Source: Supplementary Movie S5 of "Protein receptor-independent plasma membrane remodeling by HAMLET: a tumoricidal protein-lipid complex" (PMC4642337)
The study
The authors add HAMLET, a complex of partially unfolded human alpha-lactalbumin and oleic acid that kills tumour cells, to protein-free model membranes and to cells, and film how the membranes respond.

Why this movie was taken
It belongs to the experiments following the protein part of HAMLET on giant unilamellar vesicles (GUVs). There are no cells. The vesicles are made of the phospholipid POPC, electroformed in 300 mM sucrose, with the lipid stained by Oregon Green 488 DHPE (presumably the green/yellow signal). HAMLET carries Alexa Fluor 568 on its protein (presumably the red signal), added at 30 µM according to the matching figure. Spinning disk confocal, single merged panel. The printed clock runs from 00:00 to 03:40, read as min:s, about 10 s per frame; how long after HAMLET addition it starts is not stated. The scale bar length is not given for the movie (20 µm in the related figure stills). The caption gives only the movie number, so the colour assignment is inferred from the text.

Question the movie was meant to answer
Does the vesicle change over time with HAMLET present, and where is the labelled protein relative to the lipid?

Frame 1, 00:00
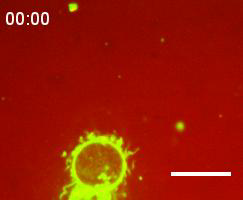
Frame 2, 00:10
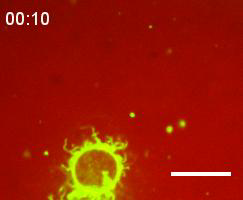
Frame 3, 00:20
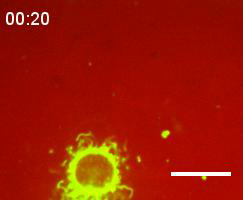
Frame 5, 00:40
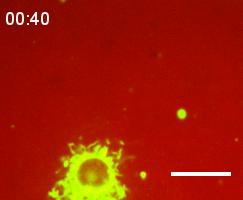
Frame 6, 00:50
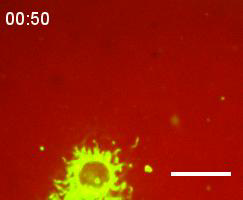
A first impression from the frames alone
Lumen empties gradually and stays taut and round while its outward tubes stay slack. Seen: the lumen narrows over about two minutes with no visible burst. Its roof stays a smooth arc to about 01:20, while the tubes outside curl and bend freely. Lumen haze does not rise steadily during the first 70 s, which argues against simple focal drift toward a lipid-coated cap. Known: membrane with strong preferred curvature can draw area from a mother vesicle into tubes and keep that vesicle tense. Inference: tube formation by HAMLET-modified membrane may itself squeeze solution out through small defects. Tubulation would then drive the leak, not merely store membrane left over from it.

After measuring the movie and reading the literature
Tube-covered vesicle shrinks smoothly; pulling by tubes unproven
A HAMLET-treated lipid vesicle really does shrink smoothly while sprouting limp outward tubes, as the paper already reports, but whether the tubes squeeze the fluid out is untested, and some tube-tufted vesicles in other movies do not shrink.

The central claim, that tubes drive the fluid out, is untested: it needs tension, volume, dye and pre-leak measurements that these movies lack.

The visible event is real. In Movie S5 one vesicle covered in outward lipid tubes loses its lumen over about two minutes. Its fitted upper arc falls from 25.8 to 13.7 px in 80 s without a jump, departing from a circle by under half a pixel. 'Round' is measured. 'Taut' is not: the residual is below resolution, the rim is saturated, and 10-s frames cannot show flicker.

One supporting argument is wrong. Haze rises in every frame to 01:20, so it cannot dismiss drift. Fig. 2A(i), uncropped, does so better: the abutting vesicle keeps its size and focus in four of four stills.

Do tubes squeeze the solution out? All four gradually shrinking HAMLET vesicles that I measured, one each in S5, S1A, S1B and S1C, carry many tubes, and ten other tracked vesicles did not shrink appreciably. But at least two of those ten have surface tufts and still keep their size: S1C upper, 68.4 to 69.2 px, and presumed S7, 65 to 64 px. S6 holds size, then collapses abruptly. Tubes therefore do not always bring shrinkage, though some tufts may be debris. S5 shrinkage slows, where constant tension through a fixed pore should accelerate it; S1A accelerates. S1A is faceted or teardrop-shaped at its fastest, not round. In the fatty-acid control S4, three of six vesicles shrink round without visible outward tubes, although two may be leaving focus. A smooth round lumen is thus not diagnostic of tube pulling.

The S5 lumen is about as red as the bath from frame 1, while non-collapsed lumens in S6 and presumed S7 stay darker. This one vesicle was probably already permeable to labelled protein, so the movie starts too late to order leak and tubes. The paper reports leakage only after collapse, using NBD-glucose; raw channels would be needed to press the difference.

The source already reports tense spheres, lumen shrinkage with tube growth, diameter curves for POPC and tumour-lipid vesicles, and spontaneous curvature as cause. Outside it, the nearest papers opened are melittin shrinkage and pore-linked tubulation. I judge coupled tubulation and permeabilisation about 60% likely and tube-driven efflux about 15%.

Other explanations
(1) Strong form: tubes generate tension that drives efflux. About 15%, lowered because tufted vesicles can hold their size. For: round lumen, 4 of 4 shrinkers bear tubes. Against or missing: tufted non-shrinkers, slowing kinetics, no tension measure.
(2) Leak or lipid loss first, tubes merely storing spare membrane. About 15%. For: lumen bath-bright at frame 1; in S4 (oleic acid or oleate) 3 of 6 tracked vesicles shrink round with no visible outward tubes: 37.9 to 25.8 px and 26.1 to 17.6 px in ~200 s, 27.6 to 18.8 px in ~75 s. Two stay at 27 and 22 px; one enlarges from 50.8 to 57 px. Rim width stays 4-5 px with flat interior in the largest; it broadens to 6.2 px in the second and 8.5 px in the third, so those two may be partly leaving the focal plane. Against: different reagent, area not accounted for.
(3) Focus drift or vertical movement. About 5% as main cause. For: monotonic haze. Against: Fig. 2A neighbour constant in 4 of 4 stills; a tilt of the tubulated vesicle alone is not excluded.
(4) Glare narrowing the lumen. About 5% as main cause; clearly contributes from frame 10, where thresholds give R 5.2-10.7 px. It does not easily explain the 24-px apex motion.

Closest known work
Nearest: PMC4642337 (source, opened): same shrinkage, tubes and round lumen, with diameter plots. Left as new: only the untested idea that tubes drive the efflux, and the bath-bright lumen before collapse.
PMC3705284 (passages opened): melittin 'phased shrinkage'; liposomes alternate between fluctuating and tense states, then shrink as membrane is expelled into surface particles. Differs: particles, not tubes.
PMC8188222 (passages opened): charged GUVs convert to tubes from a pore rim, sometimes leaving a smaller closed vesicle joined to tubes; contents released. Differs: electric pulse, hundreds of milliseconds, pore first.
PMC1790702 (passages opened): peptides form inward tubes; RW16 forms lipid aggregates and gradually reduces GUV size.
PMC2826418 (passages opened): HAMLET leaks small vesicles and binds GUVs with only weak signal inside; oleic acid alone caused no leak.
PMC6081385, PMC6465328, PMC6096984: search hits, not opened.

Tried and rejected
Haze as a focus test: rejected, rises in every frame. Connected-component lumen segmentation: distorted by inclusions, fails after frame 11; replaced by arc fits. Power-law kinetics: opposite trends in S5 and S1A. Fits through frame 11: thresholds disagree from frame 10. Red excess on tubes: not used, saturated green bleeds into red. S1C tubing vesicle after about frame 95: fit lost. Presumed-S7 frame 7 (R 69.2) differs from 64-65 afterwards, and frame 1 looks smaller; this may be focus change and was not resolved. S1A starting radius not measured. S4 shrinkers: reagent (oleic acid or oleate) not identified for this file.

